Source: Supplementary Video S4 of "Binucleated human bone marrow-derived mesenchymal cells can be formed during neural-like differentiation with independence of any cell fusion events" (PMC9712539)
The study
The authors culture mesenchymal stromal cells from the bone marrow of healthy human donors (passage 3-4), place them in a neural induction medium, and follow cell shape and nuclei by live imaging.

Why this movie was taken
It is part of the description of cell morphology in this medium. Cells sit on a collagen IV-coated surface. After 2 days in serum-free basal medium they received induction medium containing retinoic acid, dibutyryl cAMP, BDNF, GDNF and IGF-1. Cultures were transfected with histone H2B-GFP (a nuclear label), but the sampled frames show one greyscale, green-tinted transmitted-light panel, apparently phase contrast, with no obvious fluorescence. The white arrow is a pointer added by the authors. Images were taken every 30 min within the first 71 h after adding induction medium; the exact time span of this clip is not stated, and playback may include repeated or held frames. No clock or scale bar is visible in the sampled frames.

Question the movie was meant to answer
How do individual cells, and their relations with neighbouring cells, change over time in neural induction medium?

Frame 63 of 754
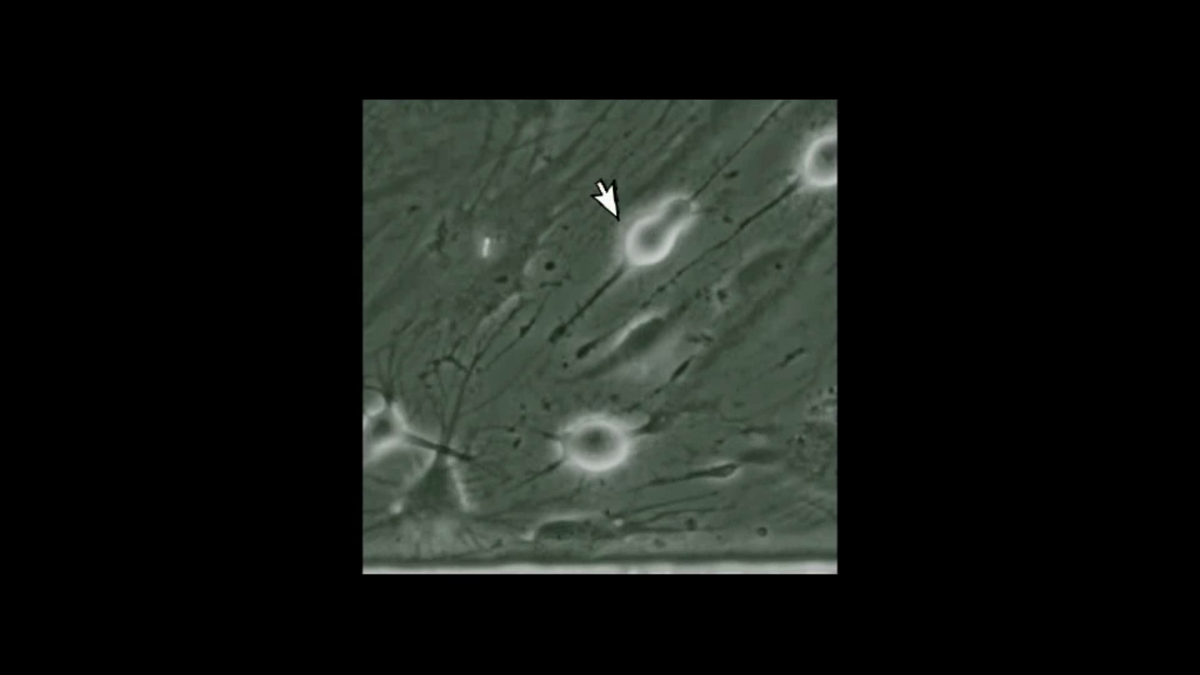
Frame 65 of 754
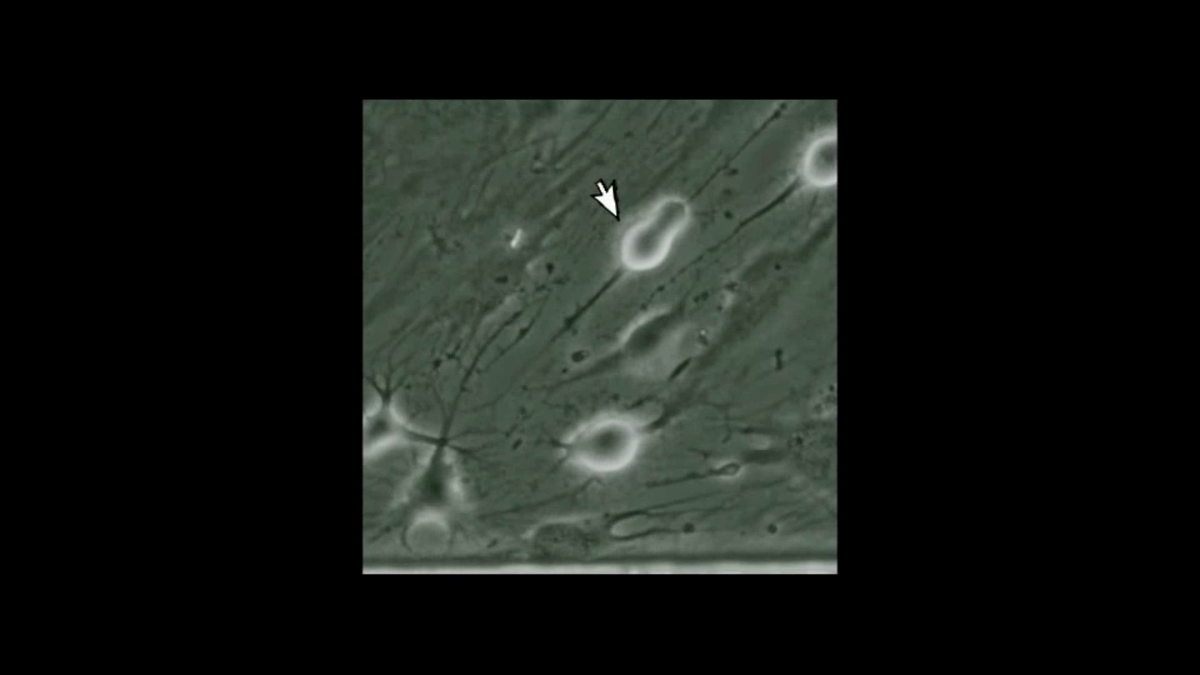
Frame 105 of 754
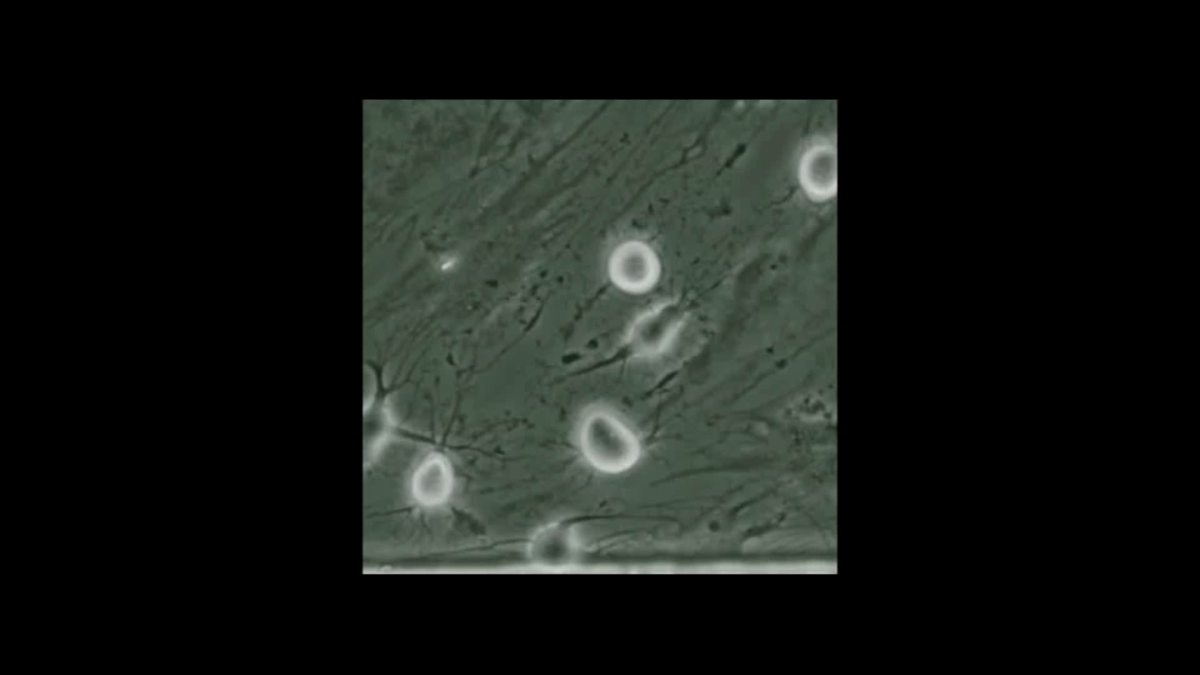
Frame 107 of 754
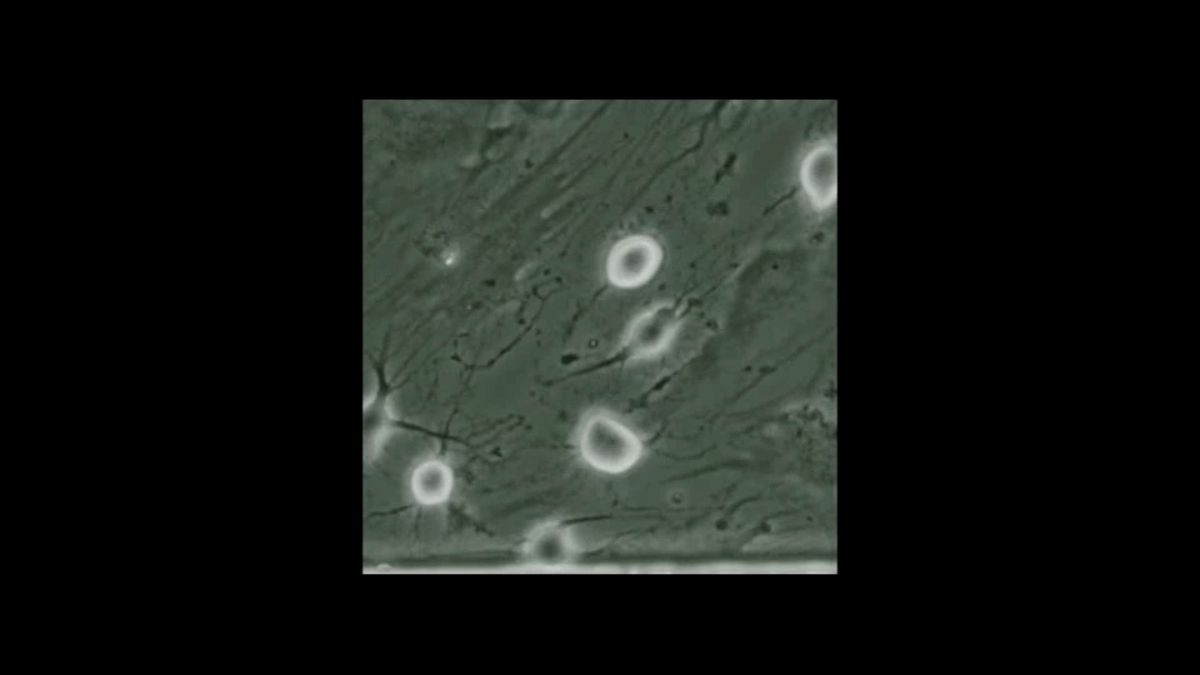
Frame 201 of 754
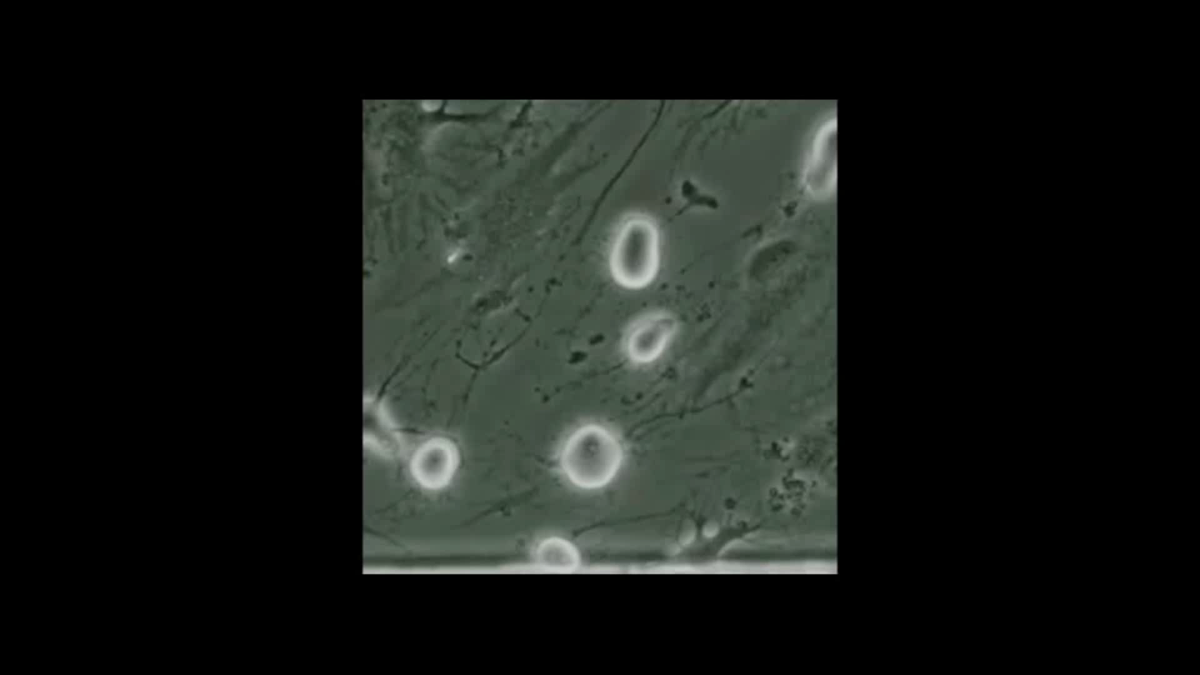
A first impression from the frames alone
Cut-off arm fragments persist for about 10 h, then a returning process seems to absorb them. Seen: a dark arm breaks at frame 65, leaving a compact fragment, and a second piece appears beside it by frame 105. The two change outline but stay on the same line through frame 215. At frame 237 a continuous dark process lies exactly along them, and the separate pieces are gone. Inference: the cell may refill or re-fuse with its own abandoned arm, so pruning is reversible. A thin unresolved tether could have linked them throughout. The notes raise track refilling but do not follow the fragments as possibly semi-autonomous pieces that are recovered.

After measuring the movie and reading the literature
Beaded cell arm refills, then is abandoned again
In two of six dark remnants followed by eye in stem-cell movies, lumps left on the track of a shrinking cell arm later became part of a continuous arm again, but that arm was then left behind once more and whether the lumps had ever been sealed off is unknown.

What cannot be tested comes first: unlabelled phase contrast cannot show whether the arm tip was sealed off, and the matching Fig. S4 picture could not be opened.

As these stromal cells round up, their long arms thin and leave material on the substrate. The first reader followed one arm tip that seemed cut off and later recovered. The sequence is real. In the 91 distinct images one lump separates at frames 61-69 and a second appears at 93. Both stay separate through 227, about 8 h, then in one 30-min step become a streak joined to a line to the rounded cell at upper right. That cell, not the narrowed neighbour, is the probable owner, because the tip is collinear with its original arm.

The interpretation needs weakening. 'Cut off' is undecided. On the track toward the upper-right cell a faint line is deeper than nearby parallel controls in frames 143-219; at 101-127 it is weaker and some other offsets are as deep. Between the lumps, and just beyond the second, no continuous line is visible. At rejoining, darkness in the box was 7,271 before and 8,302 after, within earlier scatter, so the lumps seem to stretch out along the line. 'Absorb' is not seen: the tip withdraws over hours, but the stretch nearest the cell fades from about 327 and a beaded remnant remains at 493.

S3 holds one repeat. A dark body at the end of a thin line becomes part of a thick process as ridge contrast goes from -2.1 to -19.1 (control -1.0 to -2.6), and when the process thins a compact body is left again. Its line is at control level at some earlier times (279, 303) and mostly so after 385, so a lasting thread is not shown there. Counting all remnants followed by eye, 2 of 6 clearly rejoined; the others shrank, faded, or were ambiguous.

The text, captions and Figs 1-3 of the paper do not describe this. Rounded mitotic cells are known to respread along retraction fibres (PMC7614879). What is left as new is slow rejoining and second abandonment of lumps in non-dividing cells, seen twice. I favour beading and refilling of a retraction fibre (inferred, about 65%); re-fusion after severing and overgrowth of separate fragments each remain possible at about 15%. Photobleaching across the gap, with images every minute, would decide.

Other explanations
1. True severing, then membrane re-fusion with the returning process: about 0.15. For: visible gap for about 8 h, no line between A and B, sudden rejoining, no clear S3 thread at some times. Against: line on most of the track in 143-227, gain of contrast after the 'break', stepwise thickening in S3.
2. A new process grows beside or over fragments that stay separate but unresolved: about 0.15. For: in S3 a compact body reappears after the process thins, as this predicts. Against: in the main movie both lumps vanish as compact bodies in one image and are not seen again at their old positions.
3. The fragments belong to the narrowed cell and were picked up by another cell: about 0.04. For: early segment overlies that cell's edge. Against: collinearity with the UR arm.
4. Focus, compression, held-frame or drift artefact: about 0.01.

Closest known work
Nearest opened: PMC7614879 (passages): mitotic cells stay attached by retraction fibres that act as a memory of shape, daughters respread along them, and Ras activation causes the fibres to break. Same: rounding leaves fibres along the old footprint that guide re-occupation. Different, and left as new: non-dividing stromal cells, lumps that last about 8 h, rejoin and are left behind again (2 remnants).
PMC11473597 (passages opened): migrasomes form on retraction fibres and are left behind. Different: here lumps rejoin a process.
PMC8187441 and PMC10848534 (passages opened): same group and similar cells; no fragment recovery in the passages found.
Not opened, abstracts only: PMC9023195 (migrasome uptake by other cells), PMC10165398 (interphase rounding with retraction fibres), PMC11706780 (membrane mechanics of pearled axons), PMC10167995 and PMC7255869 (C. elegans axonal fusion after severing), the precedent for the re-fusion idea.

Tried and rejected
Held frames and drift: excluded as causes. Y-shaped lump near (700,195), main movie: the arrowed cell reaches it at 211 and its darkness falls from 8,715 (201) to 2,435 (243) and 611 (251), but dark points remain and the cell's halo moves into the box; not counted as rejoining. S3, two other remnants (right-hand pair and a spindle between processes): they shrink or fade without clear refilling. S5 remnant: keeps its thread and shrinks along it, no returning process to frame 535. S3 fragment darkness after 369 is unusable because the body left the measuring box. S2 and S1: montage only. Not done: blinded count of all remnants; separate measurement of the gap next to the lumps; tracing of the S3 body to its parent cell.

